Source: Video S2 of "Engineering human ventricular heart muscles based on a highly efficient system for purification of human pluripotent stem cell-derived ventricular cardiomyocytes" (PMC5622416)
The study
The authors use TALEN genome editing to insert a selection marker (neomycin resistance or EGFP) directly after the ventricular gene MYL2 in human pluripotent stem cells, differentiate the cells into the cardiac lineage in a dish, and test whether the marker can be used to select ventricular cardiomyocytes.

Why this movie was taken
It is part of the test of the neomycin version. The cells come from the human embryonic stem cell line H7 carrying one edited allele (MYL2 Neo/w), in which the resistance gene is expressed along with MYL2. By the methods, cells were dissociated and replated 22 days after the start of differentiation, then given 100 µg/ml G418 for 7-8 days. The movie is a single greyscale transmitted-light view (apparently phase contrast) with no fluorescent marker, labels, clock or scale bar. The exact day of filming, frame interval, playback speed and scale are not stated.

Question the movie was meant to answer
What is the condition of these cells under G418, and what activity, if any, do they show?

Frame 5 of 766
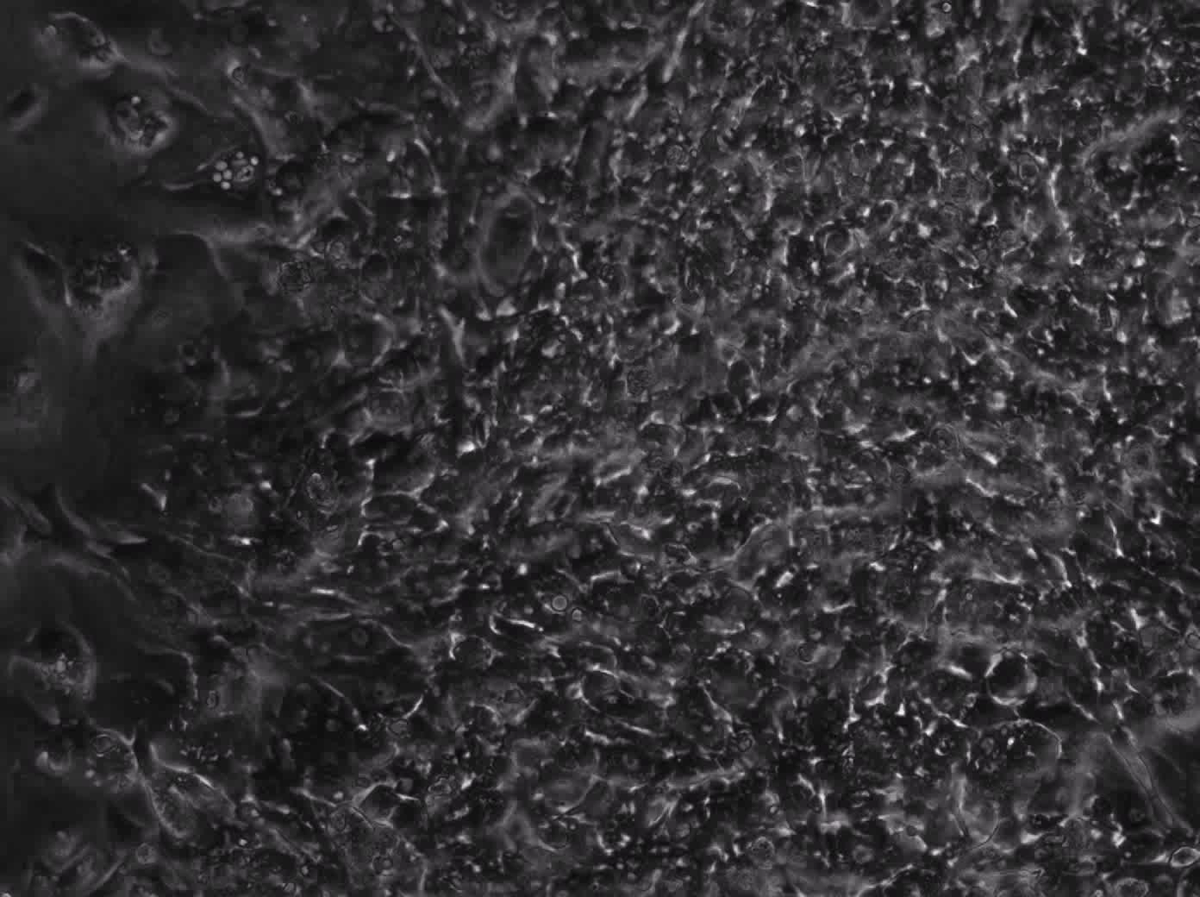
These are cardiac-lineage cells grown from human embryonic stem cells, and the drug makes their survival depend on the ventricular programme. G418 blocks protein synthesis on the ribosome, while the neomycin-resistance enzyme inactivates it by phosphorylation. Because the enzyme is expressed along with MYL2, which encodes the ventricular regulatory myosin light chain, cells with an active MYL2 gene should endure and the rest should gradually fail. In other cultures, stem-cell-derived cardiomyocytes fire spontaneous action potentials, calcium then drives their sarcomeres to shorten, and gap junctions spread the excitation so that neighbours contract together. The movie can therefore test whether the cells under selection still do mechanical work.

At this moment the culture holds a crowded, attached, probably multilayered sheet, whose closely apposed cells have bright, refractile borders. Such continuity would allow electrical coupling but does not prove it. Along the sparse margin, flat, widely spread cells carry clusters of granules and vacuoles around their centres; they may be drug-stressed non-myocytes, though spread cardiomyocytes can look similar. A few round profiles within the sheet could be vacuoles, blebs or dying cells, but wholesale detachment is not evident. Morphology alone cannot identify ventricular cells, and one still frame cannot reveal beating.

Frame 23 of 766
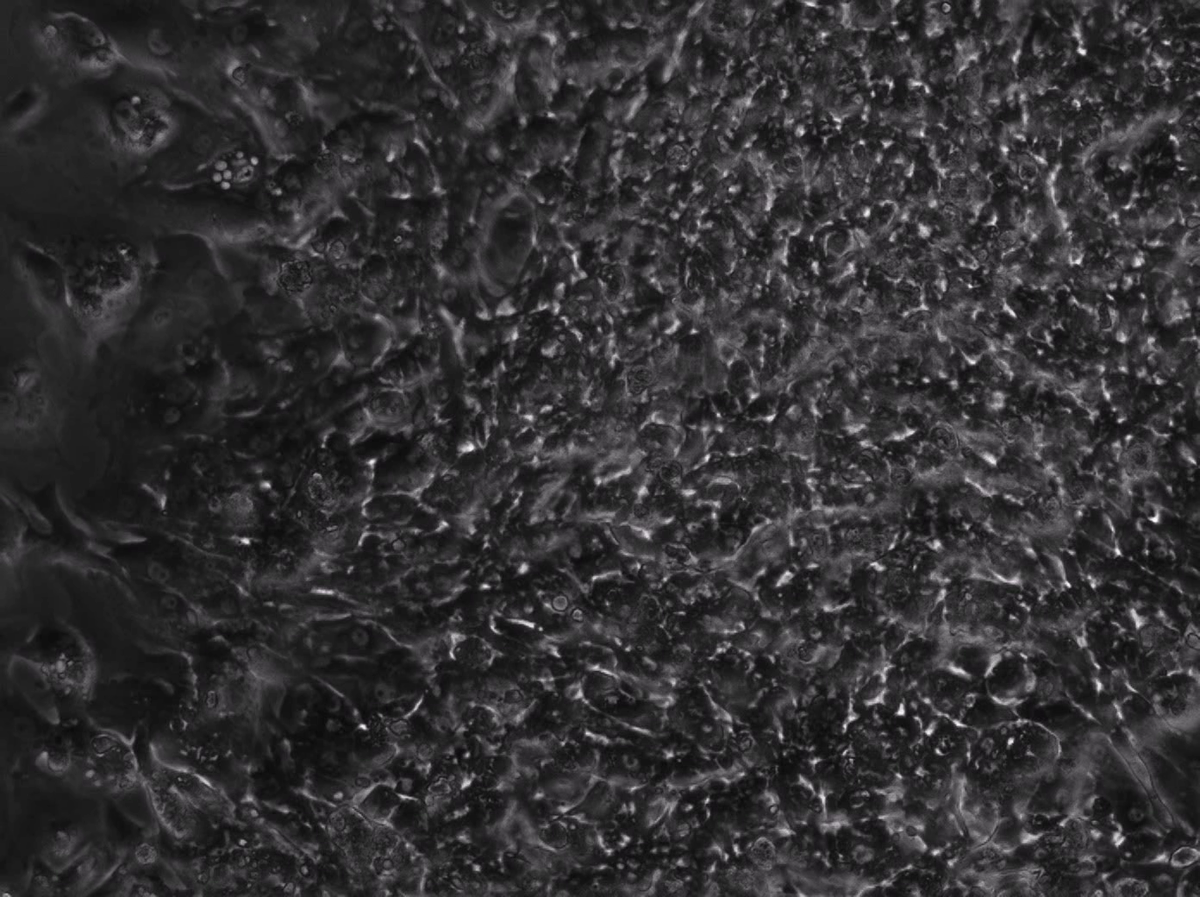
The sheet is probably finishing the relaxation of a contraction that began before the recording. In the first few frames, borders across the dense region, most of all at the end farthest from the sparse margin, slide a short way in a common direction within each area, quickly at first and then ever more slowly. By the end of the interval they have almost stopped. The granular cells at the sparse margin keep their places, so the dish is not moving. The image also sharpens over these frames, but sharpening alone would not carry neighbouring borders the same way.

A movement that decays like this fits a layer settling back to its resting shape: sarcomeres have let go because calcium has been cleared, and stretched adhesions and neighbours bring the cells home. No shortening is seen yet, so a slow mechanical settling from another cause remains possible. No cell rounds up or detaches, but G418 kills over days, so less than a second, if playback is near real time, says little about selection.

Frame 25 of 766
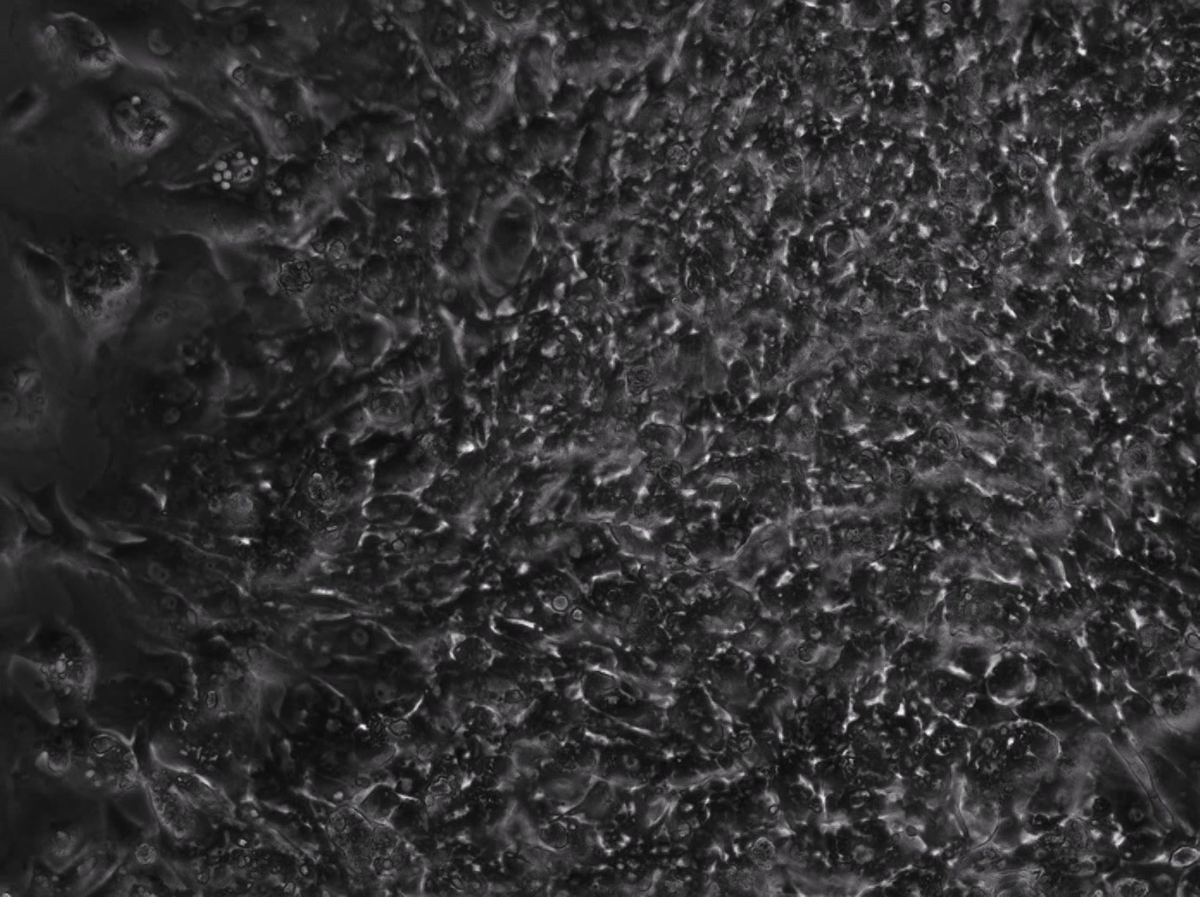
The sheet is all but still over these two frames, with only a trace of its settling left. Cell borders, round profiles within the crowded region and the granular cells at the sparse margin all hold their positions to within the flicker of fine texture. No group of cells begins to shorten or pull on its neighbours, and none rounds up or lets go.

So brief an interval adds little. If playback is near real time it lasts less than a tenth of a second, so it fits easily within one diastolic pause, with myosin held off actin because cytosolic calcium is low. That reading goes well with the settling just before it, but two still frames cannot by themselves tell resting myocytes from cells that never beat. G418's effect on protein synthesis is far too slow to show here.

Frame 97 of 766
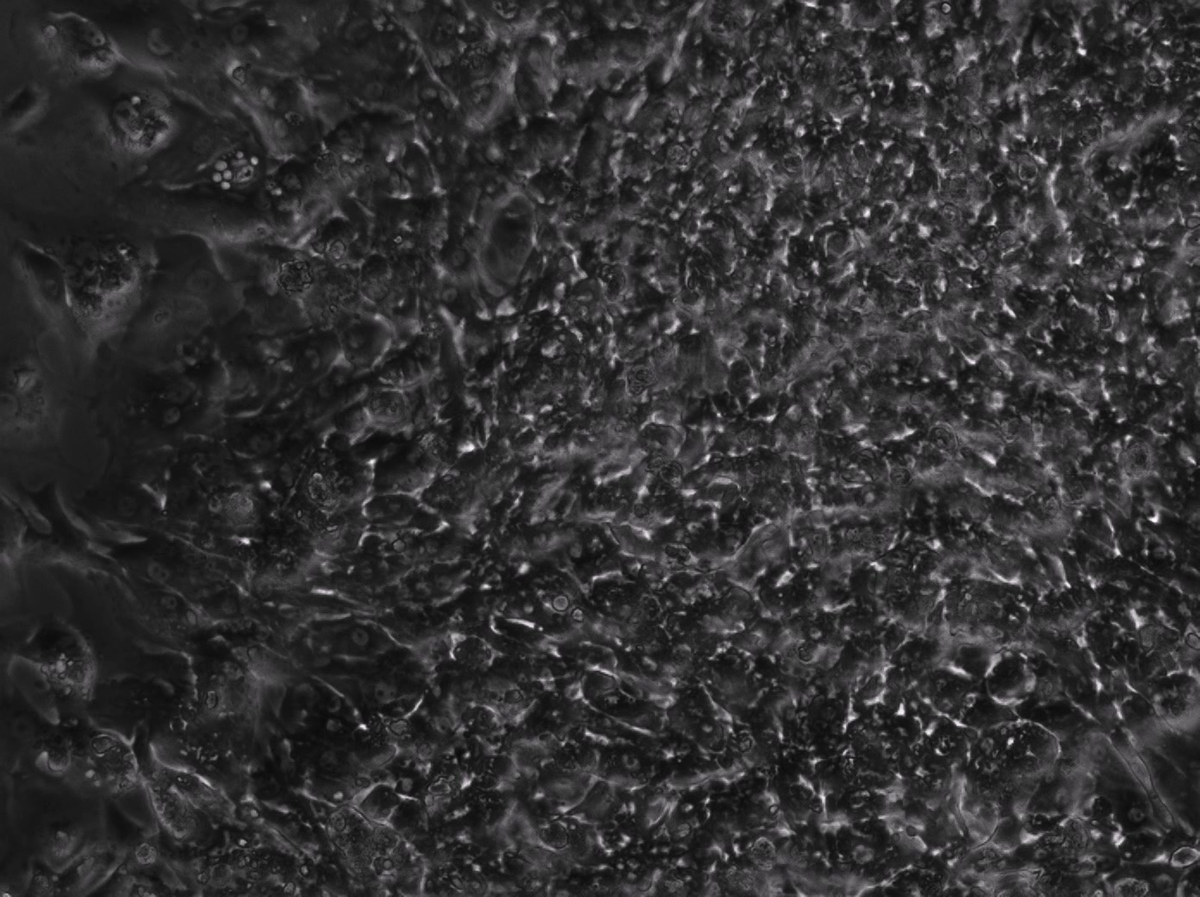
The sheet comes fully to rest and stays there for most of this stretch. The last of its settling is gone by about frame 40. After that, the cell borders, the large round, vacuole-like profile and the granular cells at the margin hold their places for more than 50 frames. In the last few frames, borders in the dense region begin a very small shift with a shared direction, less than a tenth of the cells' spacing detail and too slight to name on its own.

If playback is near real time, this rest lasts about two seconds, an ordinary diastolic pause for slowly pacing myocytes. Calcium would be back in the sarcoplasmic reticulum, troponin would keep myosin off actin, and pacing cells would be drifting toward threshold. A quiescent region would look the same until it moved. The lasting attachment shows a structurally intact sheet, but cannot tell resistant cells from cells G418 has not yet killed.

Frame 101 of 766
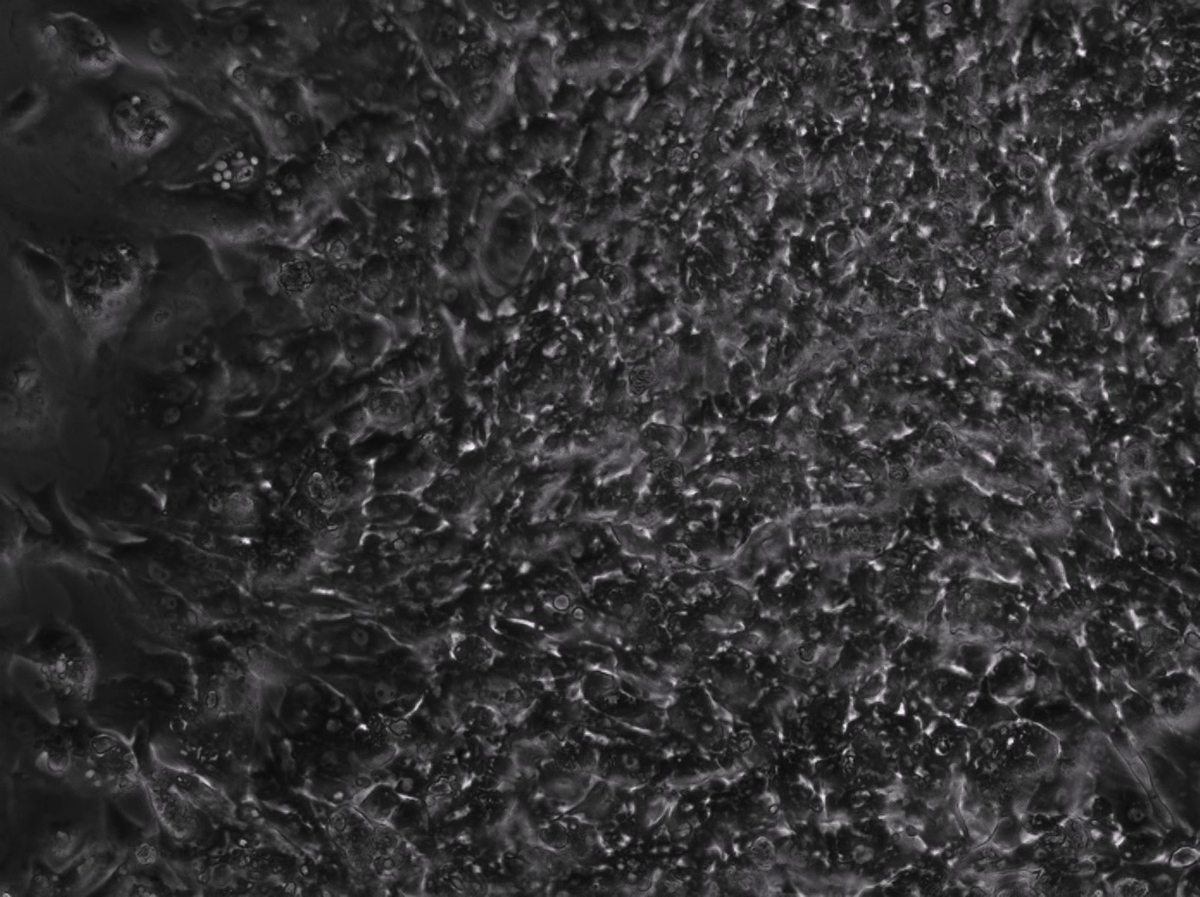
The sheet contracts: this is the first shortening stroke in the recording. Over these four frames borders throughout the dense region are drawn inward from all sides toward a common zone in its middle. They move together within the limits of the frame rate. The large rounded cell starts to lose its even outline, and the strand beside it is carried along. The granular cells at the sparse margin stay put, which rules out movement of the stage, and the inward convergence rules out a simple focus change.

If playback is near real time, the stroke is well under way in little more than a tenth of a second, far too fast for crawling or drug-induced death. It is the speed expected when an action potential releases calcium and sarcomeres shorten, so cardiomyocytes are very likely at work. Coupled neighbours firing almost together would explain the spread, although strong cells can also tow passive ones. Relaxation is not yet seen, and contraction proves neither ventricular identity nor G418 resistance.

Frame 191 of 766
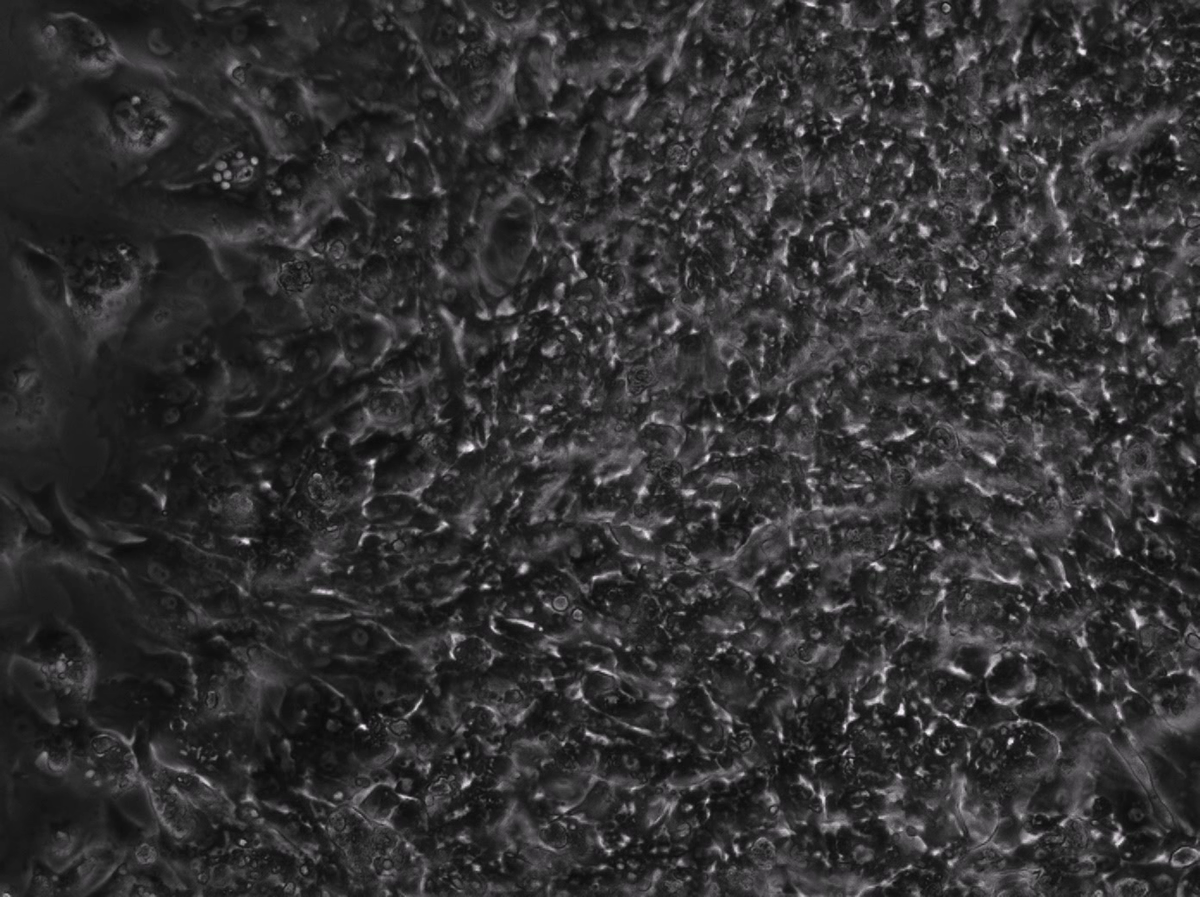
The sheet completes a full contraction cycle. The dense cells finish shortening by about frame 120, hold the pull until about frame 130, then let go, passing half-relaxation near frame 141. The large round cell is squeezed to an angular shape and fills out again. The overall shortening is only about one percent, so the cells work against a layer that hardly gives.

Relaxation is uneven. The end of the dense region farthest from the sparse margin releases first and is carried past its resting place, reaching its extreme near frame 150 and returning over the next 30 to 40 frames. Cells bordering the sparse margin release last. The early side may clear calcium sooner, or be tugged by contracting tissue outside the view. The far granular cells barely move.

If playback is near real time, the squeeze lasts about 1.4 seconds at half height. A fast rise, a hold and a return to the same shape fit cardiac excitation and calcium reuptake, and make working cardiomyocytes very likely.

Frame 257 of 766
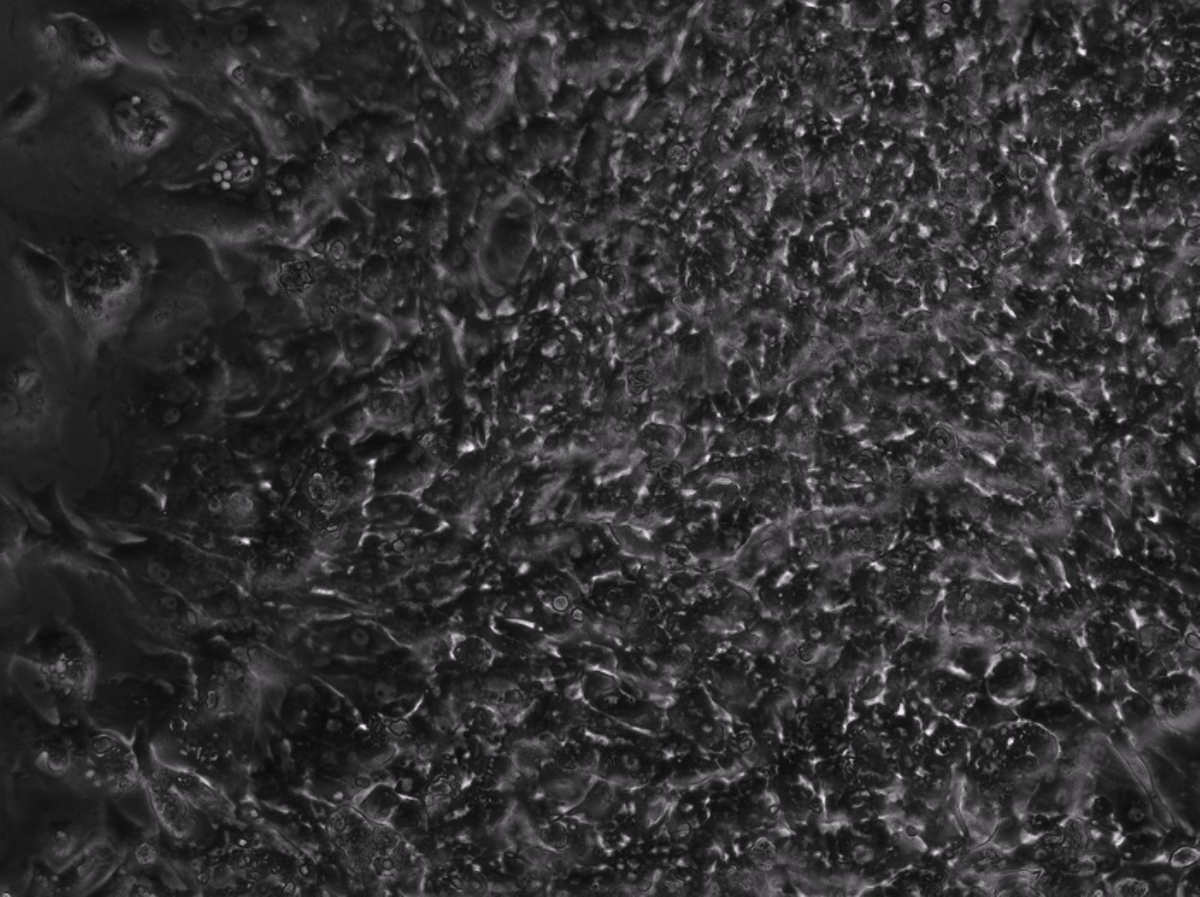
The sheet rests after its beat. Borders deep in the crowded region, including the long curved ones that a neighbour's pull should bend, keep their shape and spacing. The round cell is full and smooth again, and the granular marginal cells stay put. Every part of the layer has returned to the arrangement it held before the contraction, so the shortening was elastic and left no lasting rearrangement.

If playback is near real time, this pause lasts about two seconds. The myocytes are probably in diastole: cytosolic calcium is low, cross-bridges are detached, and cells that pace the sheet are slowly depolarising toward threshold. The contraction before it was strong enough to move the whole dense region, so a second of that size would not have gone unnoticed here. One beat does not define a rhythm. Continued attachment shows that the sheet is holding together, not that its cells are resistant.

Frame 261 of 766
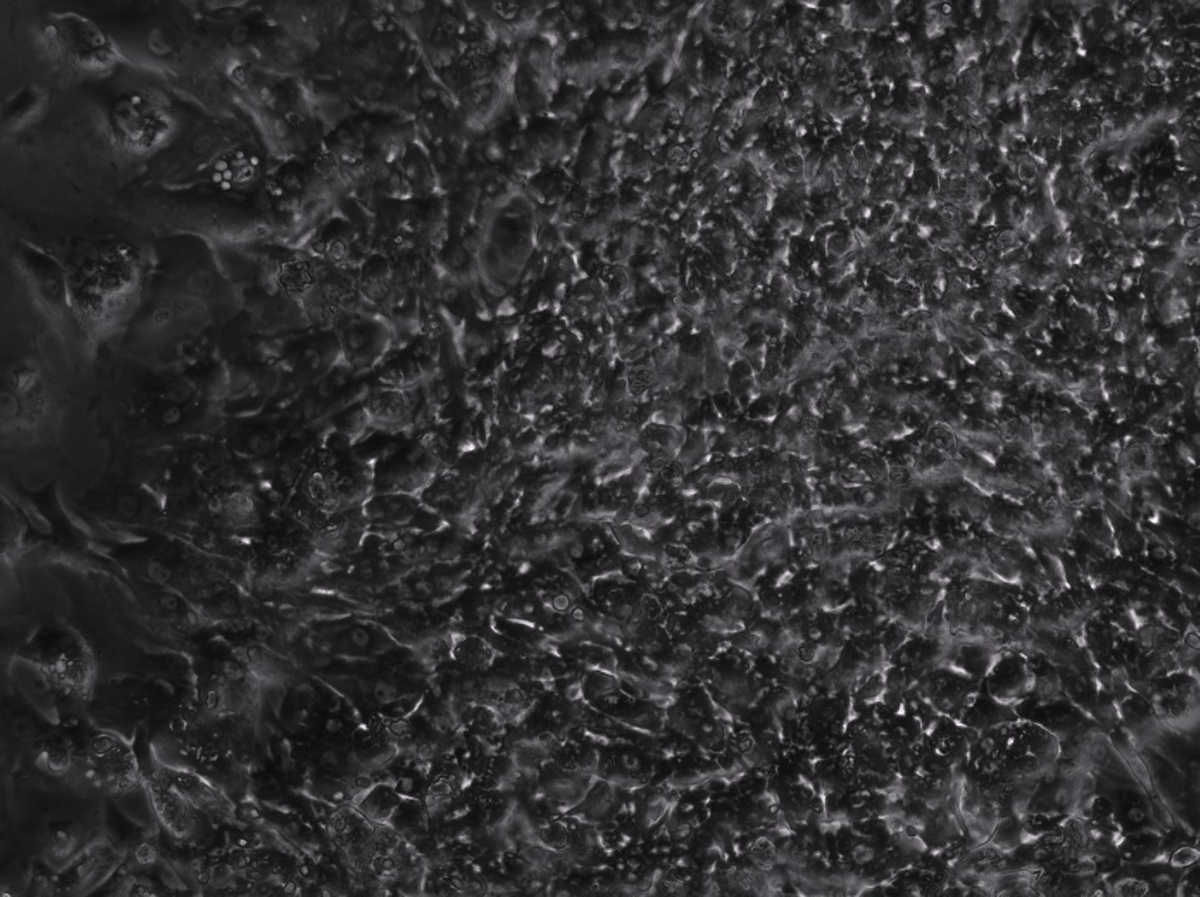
The sheet starts a second contraction. At the beginning of the interval the dense region is barely stirring. By its end, borders from all sides have moved toward the same central zone as in the first beat and have covered more than a third of the distance. The round cell is only beginning to shift and still looks nearly smooth. The spread, granular cells at the margin stay in place.

The same cells moving in the same directions is hard to explain by focus or stage drift, and shows that the activity recurs. About 160 frames separate this stroke from the first, or a little over five seconds if playback is near real time. Within the interval the movement grows in roughly a tenth of a second, as expected when a fresh action potential releases calcium and lets myosin pull on actin. Pacing cells have probably reached threshold again. Two beats cannot establish regularity, and the interval adds nothing about G418 resistance.

